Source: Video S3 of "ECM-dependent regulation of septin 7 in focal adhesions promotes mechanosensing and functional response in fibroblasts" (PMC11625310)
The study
The authors image the underside of mouse embryonic fibroblasts (MEFs) on fibronectin-coated glass and ask how the cytoskeletal protein septin 7 relates to focal adhesions, the integrin-based contacts between cell and matrix. They compare adhesions near the cell edge (peripheral) with those beneath and around the nucleus (perinuclear).

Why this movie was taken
It is the control for a septin 7 knockdown movie. The cell received non-targeting siRNA for 48 h and expresses paxillin-mCherry, which labels focal adhesions. Imaging is live TIRF microscopy (100x objective), which shows only the layer next to the glass. The grey scale is inverted: darker means more paxillin. Left: the cell, with a magenta box. Right: the boxed area enlarged, which the caption calls the perinuclear region. No nuclear marker is shown. One frame every 10 s; printed clock in min:s, from 00:00 to 20:00. No scale bar is given. The siRNA condition is not printed in the frames; it was assigned from file order.

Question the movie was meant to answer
How do paxillin-labelled adhesions in the perinuclear and peripheral regions of a control cell behave over time?

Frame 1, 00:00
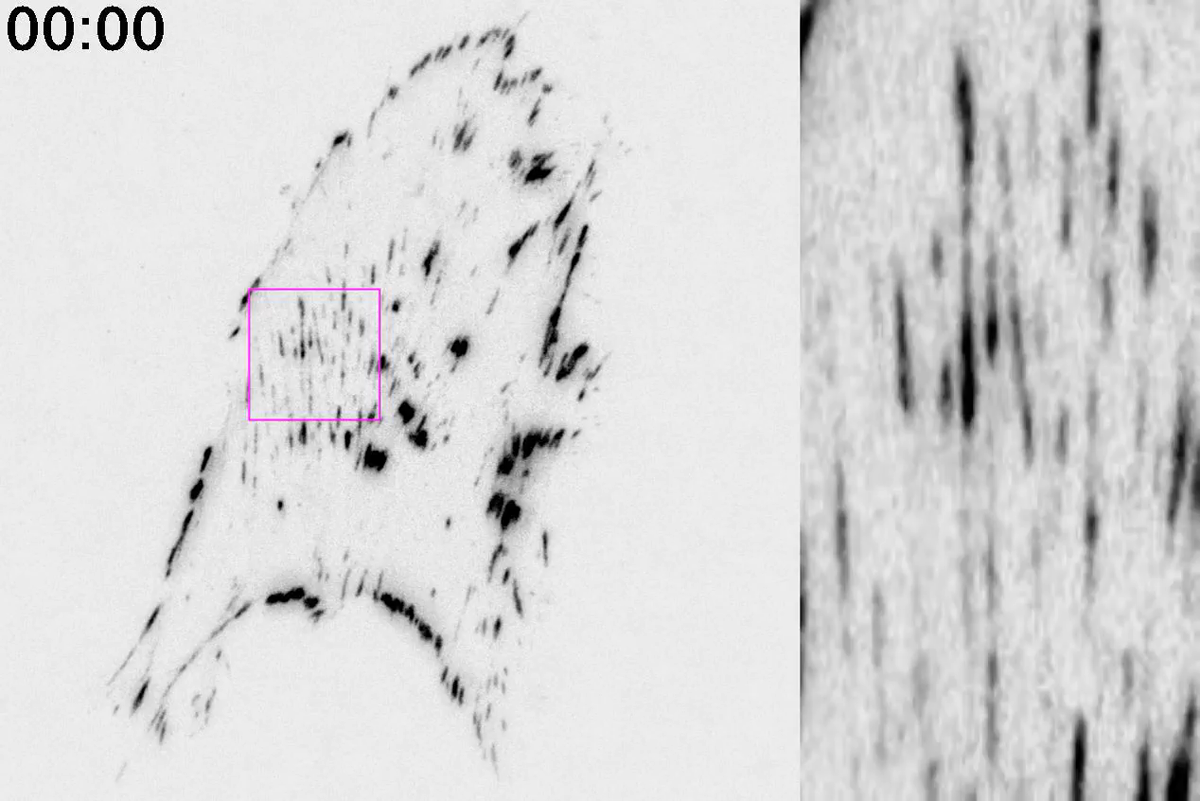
This fibroblast grips fibronectin through integrins, whose cytoplasmic tails gather paxillin, talin, vinculin and other proteins into focal adhesions that anchor contractile actin bundles. From other work, adhesions typically start small at a protruding edge, enlarge and elongate as actomyosin pulls on them, and later disassemble or slide; paxillin is an early scaffold, so paxillin-mCherry reports both assembly and loss. Septin 7 is presumably at normal levels in this control, though neither it nor actin is labelled. The test is whether adhesions beneath the cell body persist or turn over differently from those at the edge.

At the start the cell is well spread and already carries both populations. Short, paxillin-rich adhesions line the convex upper margin and crowd the concave lower margin, which arcs between two anchored corners as expected of an edge under tension. In the boxed region, adhesions are mostly thin streaks, nearly parallel to the cell's long axis, and several lie end to end along one line, probably because they share a stress fibre. Their paxillin content varies widely, from dense to barely above background, which could reflect different ages or different loads. Larger paxillin clusters sit between this region and the opposite side. One frame cannot show which adhesions are growing, or whether the convex margin is advancing.

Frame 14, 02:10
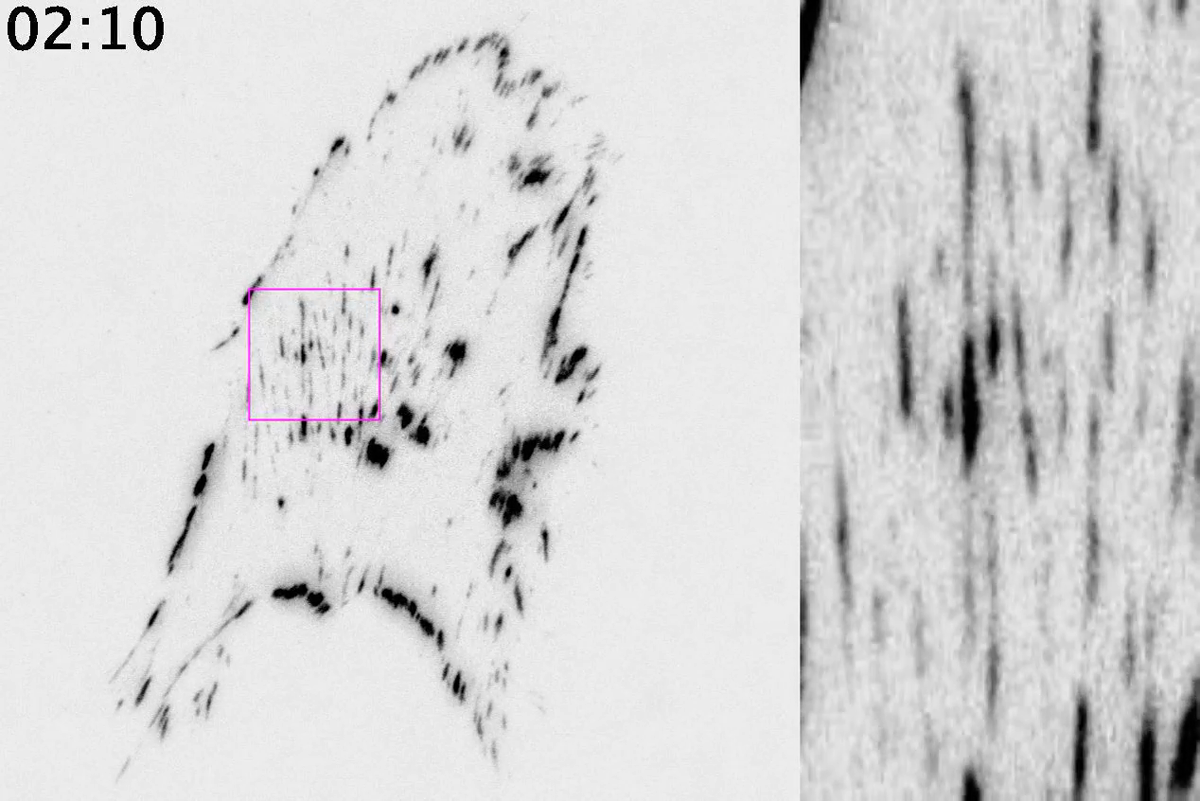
The fibroblast keeps its overall grip while the adhesions beneath its body creep toward one another, as expected if actomyosin is pulling them inward. In the boxed region, the dense central adhesion and several nearer the convex margin shift gradually toward the concave margin, while adhesions at the opposite end of the region move the other way. One of these enters the box in line with the central adhesion, which fits the suggested shared stress fibre. Opposing movements rule out simple drift of the cell. Paxillin may be added at the inner ends and lost from the outer ends, or whole adhesions may slide; these frames cannot separate the two.

Turnover is uneven: some perinuclear adhesions lose paxillin while the central one enlarges slightly, so bleaching alone is an unlikely cause. At the periphery, most adhesions persist and the convex crest does not advance, but a paxillin-rich dot on the flank beside the box sends a short streak beyond the margin, probably the start of a small protrusion. The concave margin moves inward with its dense row, about as far as the central adhesion once the enlargement is allowed for, so the inward pull reaches the edge too.

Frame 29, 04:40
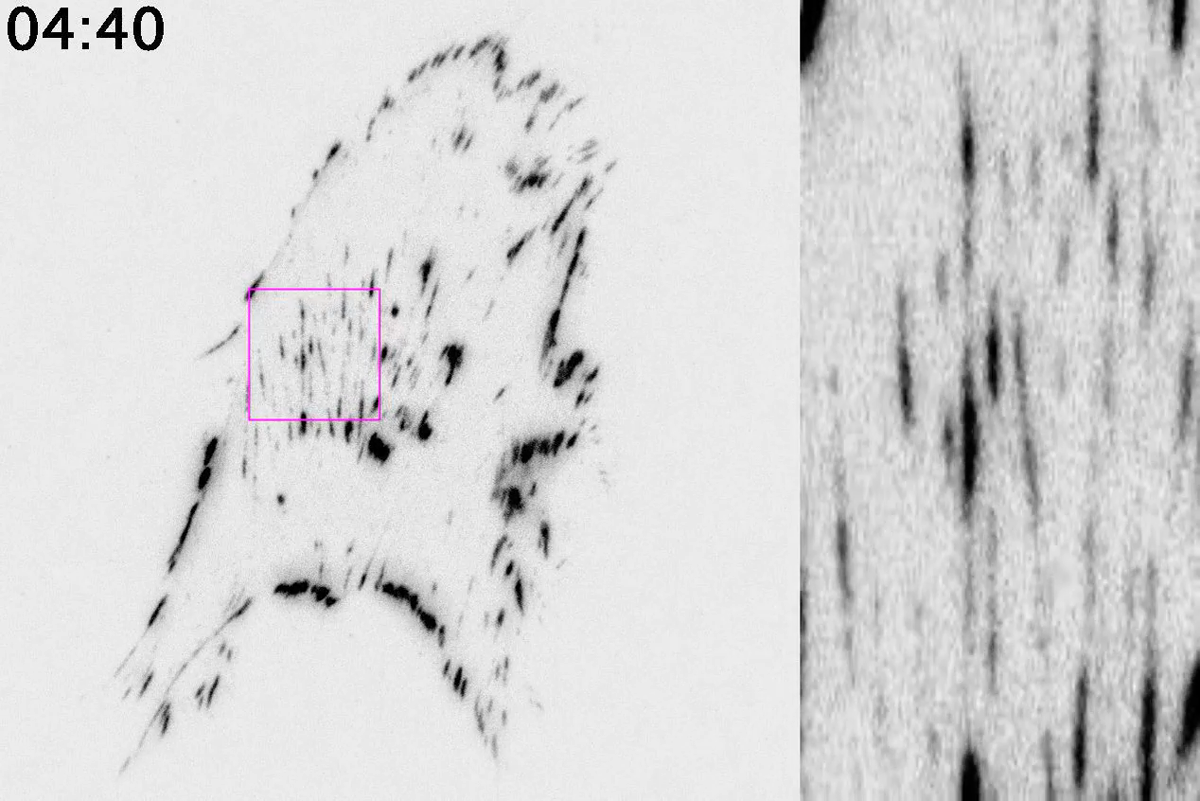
The fibroblast keeps remodelling the adhesions beneath its body gradually, and the pull along the shared lines continues. The central adhesion creeps further toward the concave margin, becoming slightly longer as its leading end advances somewhat more than its trailing end follows. That argues against rigid sliding alone and fits paxillin being added at the end facing the pull, though stretching of the plaque could contribute. The dense adhesions at the box's opposite end keep moving toward it, so contraction between the two sets remains the likeliest cause.

Remodelling is selective. The adhesion beside the central one gains paxillin and lengthens, while a faint streak between the opposing groups almost disappears and one of the larger clusters outside the box dissolves into a few small remnants, probably by disassembly. At the periphery, the convex crest holds nearly still, but the concave margin keeps moving inward as far as the central adhesion does, with its row of adhesions still dense. Small adhesions change along the convex margin's far flank, and the thin paxillin-bearing streak near the box reaches slightly further outward, suggesting local edge activity without whole-cell advance.

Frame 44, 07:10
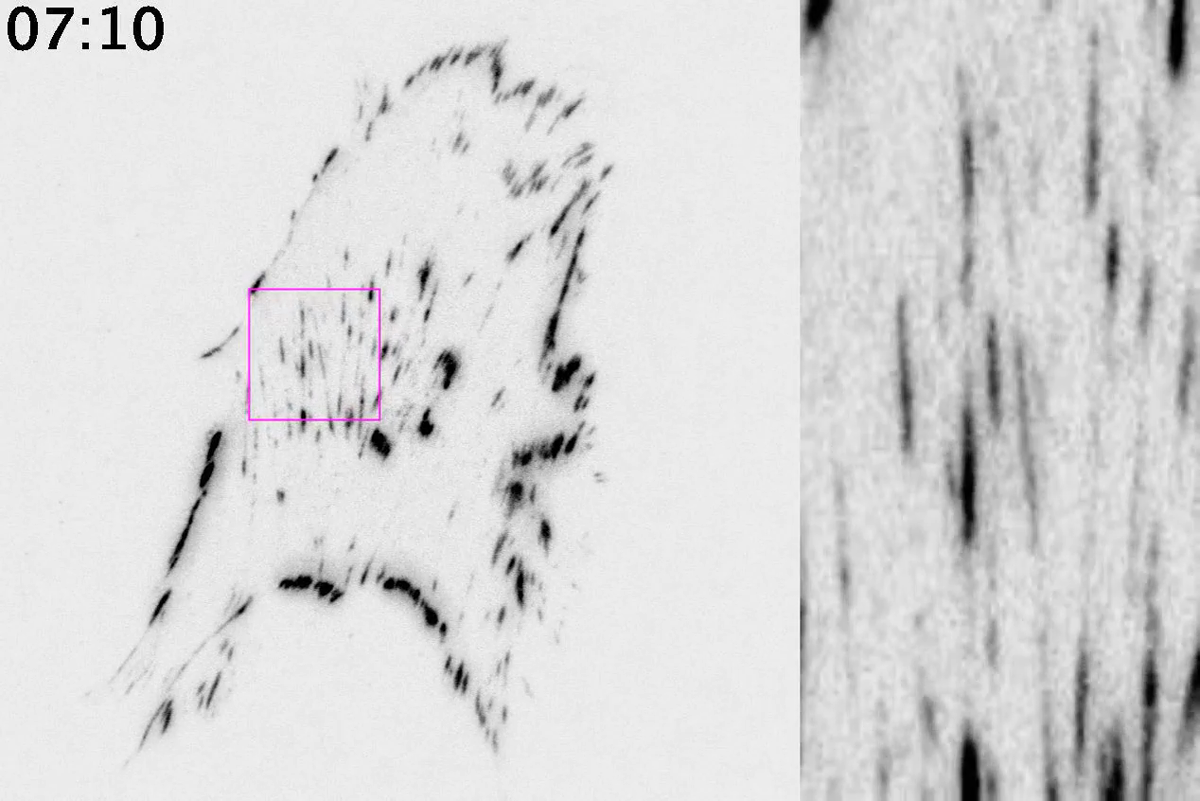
The fibroblast keeps drawing the perinuclear adhesions together while renewing contacts locally at its edge. In the box, the central adhesion's rear end now advances about one and a half times as far toward the concave margin as its front, so the plaque shortens back to its earlier length. Paxillin loss at the rear exceeding gain at the front would explain this, as would relaxation of a stretched plaque. The opposing adhesions still approach, consistent with continued contraction. The enlargement is stretched about twofold along the adhesions, so they are less slender, and their movements smaller, than it suggests.

Adhesions sharing this axis have different fates: a dense neighbour beside the central one loses much of its paxillin and a streak nearer the cell's side fades, while another lengthens toward the concave margin. Local differences in load or age probably tip each toward loss or growth.

Fine paxillin streaks appear just outside the convex margin's near flank, probably new adhesions beneath a small protrusion, and the dense row lower on that flank gains paxillin. The convex crest and the concave margin both draw inward, the latter about as far as the central adhesion, so the whole cell is tightening rather than its centre alone.

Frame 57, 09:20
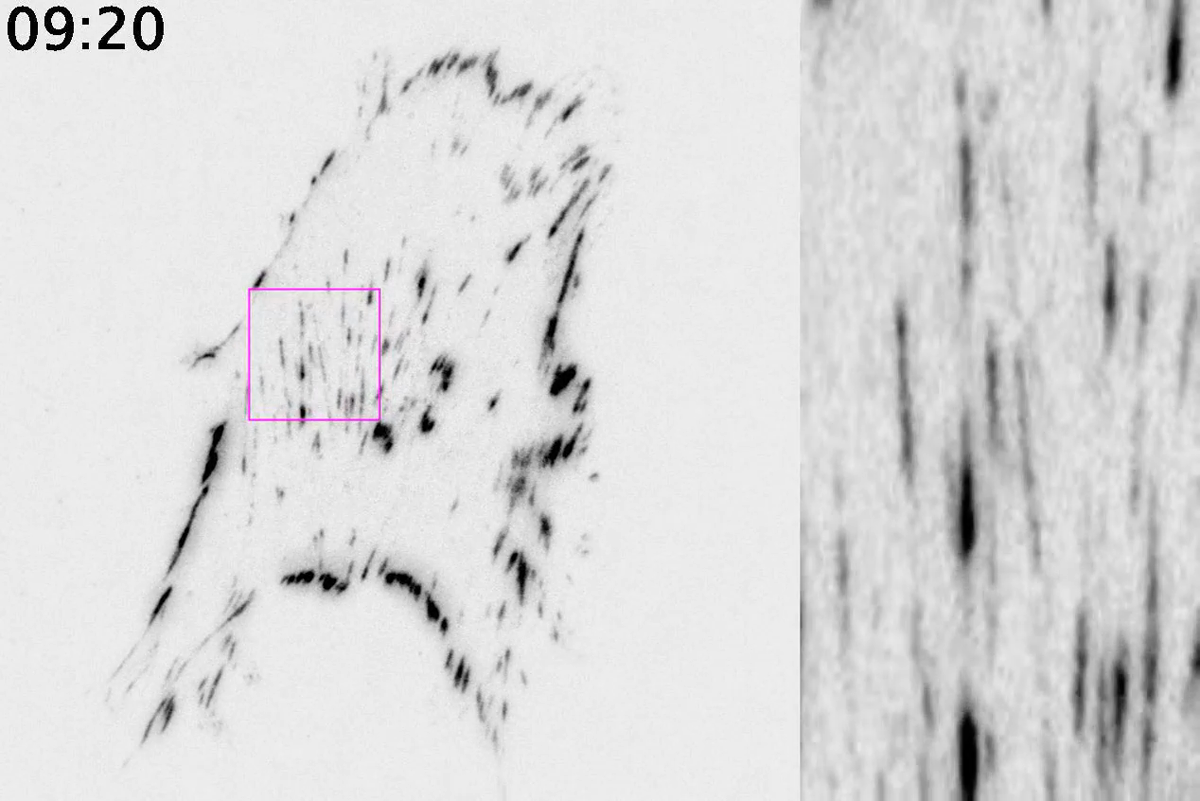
The fibroblast keeps pulling its perinuclear adhesions together, but the two sides now move unequally. The central adhesion creeps toward the concave margin while its faint side shoulder disappears and its rear closes up on its front, leaving a shorter, more compact plaque. One dense adhesion in the opposing group travels about three times farther, comes fully into the box and draws level with its neighbours as two parallel strands. Different speeds under one cell body suggest that each adhesion's balance of tension and substrate grip matters, perhaps through weaker integrin anchorage in the fast one. Rigid sliding alone cannot explain the shortening plaque, but sliding with loss at the rear and treadmilling remain unresolved.

Two dense neighbours of this fast adhesion lose paxillin as it advances, so inward movement does not guarantee reinforcement. The larger cluster beyond the box thins and breaks up, consistent with continued disassembly.

At the edge, the small protrusion beside the box extends outward and gains paxillin, supporting local adhesion formation. The convex crest retreats slightly, and the concave margin moves inward at least as far as the central adhesion, its row still dense; short streaks behind it may be new or inward-moving adhesions.

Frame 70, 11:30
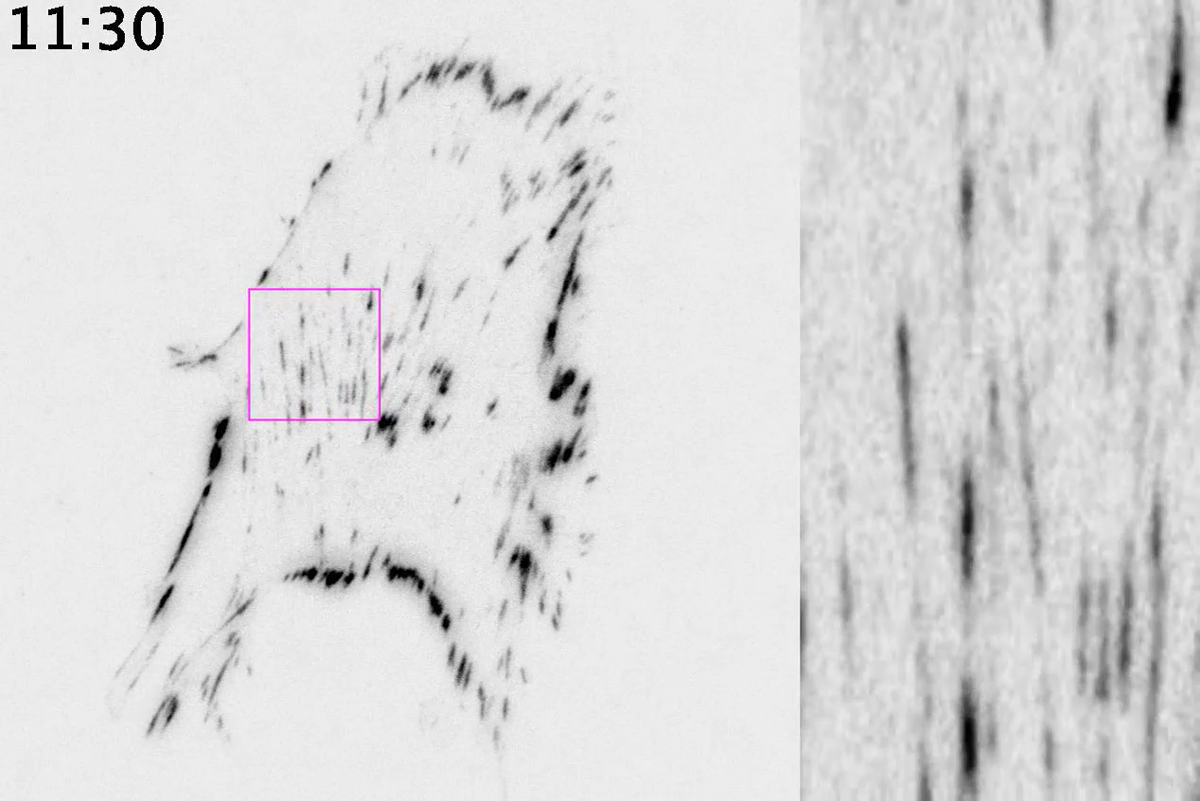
The fibroblast keeps drawing its perinuclear adhesions together, but many now lose paxillin as they move; the boxed region as a whole has lost about half of its paxillin signal, a decline that began well before this interval. The central adhesion, dense until now, becomes thinner and paler after about 10:00 while creeping toward the concave margin, and its partner on the same line begins to pale as it approaches. Exchange of paxillin cannot be in balance here: loss exceeds gain, probably as disassembly begins. Local tension may be falling, but a burst of contraction can also make adhesions slide inward and disassemble (PMC11217342). Bleaching may contribute but cannot explain the selectivity, since the long streak beside the central adhesion stays fairly dense and a compact adhesion nearer the convex margin moves further into the box without obvious loss.

The opposing group advances while its dense members thin into pale, parallel streaks. The fast adhesion thus loses paxillin too, so its speed has not led to reinforcement.

At the periphery, the small protrusion lengthens and forks at its paxillin-bearing tip. A diffuse cluster on the opposite flank fades, and the concave row begins to thin at its end nearest the boxed side. The rest of that row stays dense and moves inward somewhat further than the central adhesion.

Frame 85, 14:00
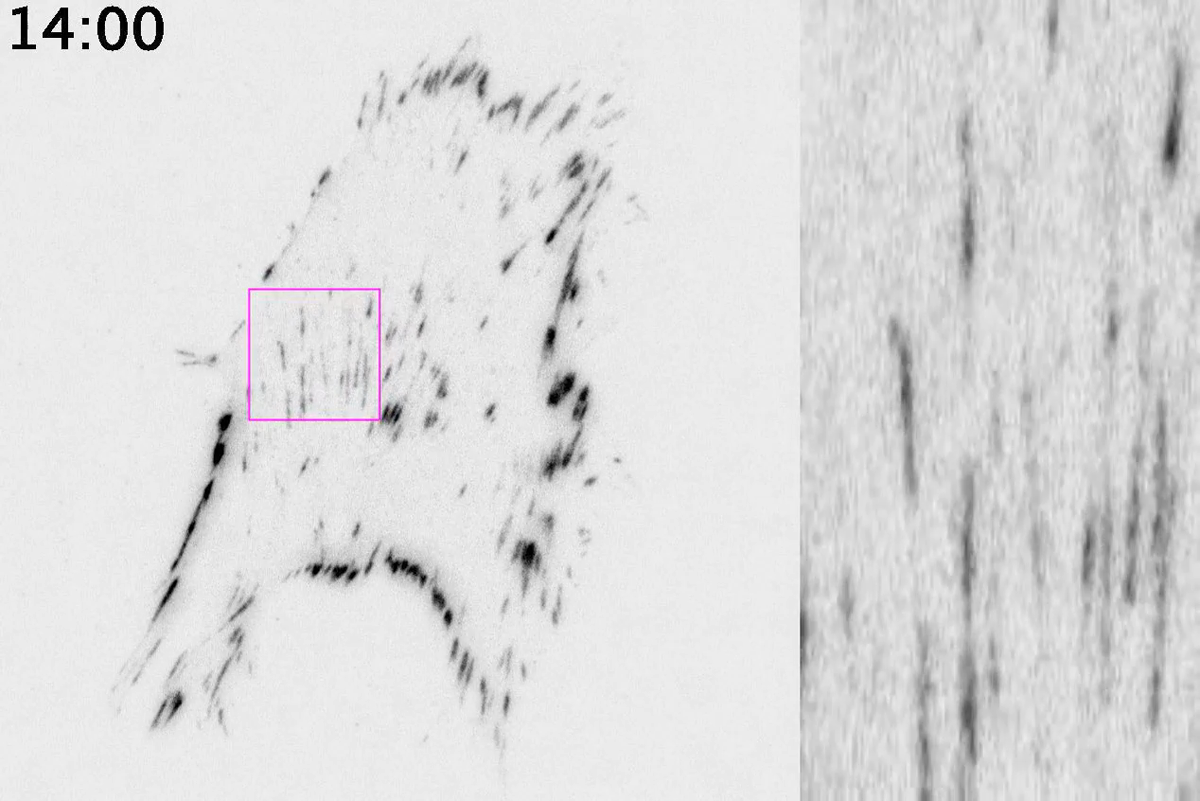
The fibroblast is dismantling its once-dense perinuclear adhesions while still pulling them together, and from about 12:30 the margins start to lose paxillin too. The boxed region had already lost half its signal while the crest and most of the concave row were unchanged, so loss under the body leads and loss at the edge follows. The central adhesion becomes a thin, pale streak, and its partner stays dense until about 12:40, then fades and stretches into a narrow trail, nearly closing the gap between them. Merging along a shared stress fibre is possible, but actin is unseen. The edge's late, sudden onset does not look like steady bleaching, and the diffuse paxillin signal between adhesions does not fall with it, which argues against dimmer illumination.

The opposing group's parallel streaks move clearly toward the convex margin, and the faint streaks between the two sets almost vanish. The long streak beside the central adhesion creeps toward the concave margin about as far as the central one does, yet keeps most of its density, so shared movement does not dictate shared loss. A compact adhesion near the box's convex side, dense until about 13:20, begins to fade.

At the convex crest, the crowded band resolves into separate streaks, some reaching slightly outward, which suggests local renewal. The small side protrusion shortens a little and its stalk loses paxillin, so its extension has stalled. The concave row disassembles at its end nearest the boxed side, while the remainder moves inward two to three times as far as the central adhesion; only the dense row on that near flank is essentially unchanged.

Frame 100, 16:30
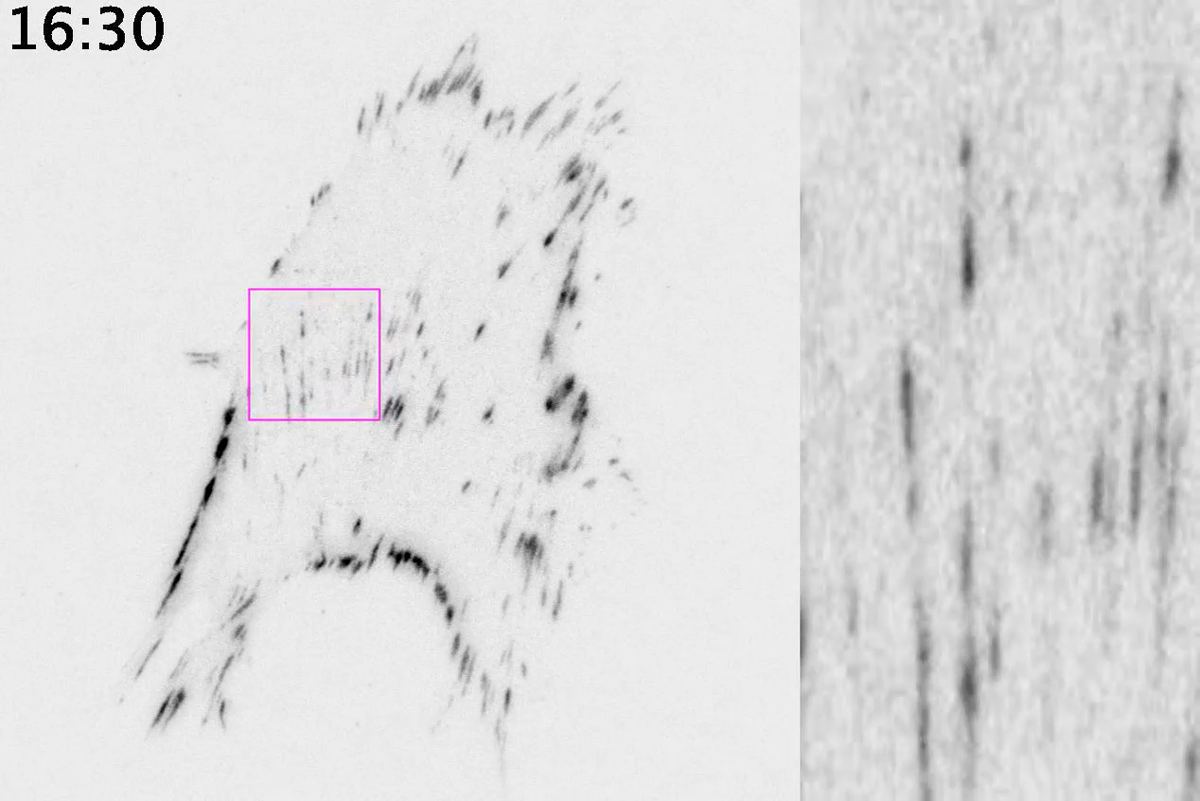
The fibroblast now loses paxillin from adhesions across most of its underside, at the edge as well as beneath the body. Between 14:00 and 16:30 the crest, the concave row and the far flank each lose roughly a quarter to two fifths of their paxillin signal, like the boxed region; the dense row on the near flank loses least. A cell-wide weakening of adhesion under continuing tension is likely, because the concave margin retracts about three times as far as the central adhesion moves, whereas a simple fall in contractility should slow retraction.

On the central line, the pale central adhesion thins a little more and creeps toward the concave margin. Its partner keeps a compact, paxillin-rich core that still advances toward it, yet the two have not merged. The opposing group's parallel streaks slide clearly toward the convex margin and become sparser.

The long streak beside the central adhesion almost stops, and it shortens by thinning at its front while paxillin stays concentrated toward the rear. That fits poorly with paxillin addition at the leading end, and suggests weakening there. The compact adhesion behind the central one advances without obvious loss, so even now the loss is not universal.

At the edge, the small side protrusion loses its stalk signal, leaving two paxillin streaks that persist at its tip. The crest's narrow point stands out further, largely because the edge beside it retreats. Small paxillin dots appear beyond the far flank while its older cluster fades, so new contacts form even as established ones disassemble.

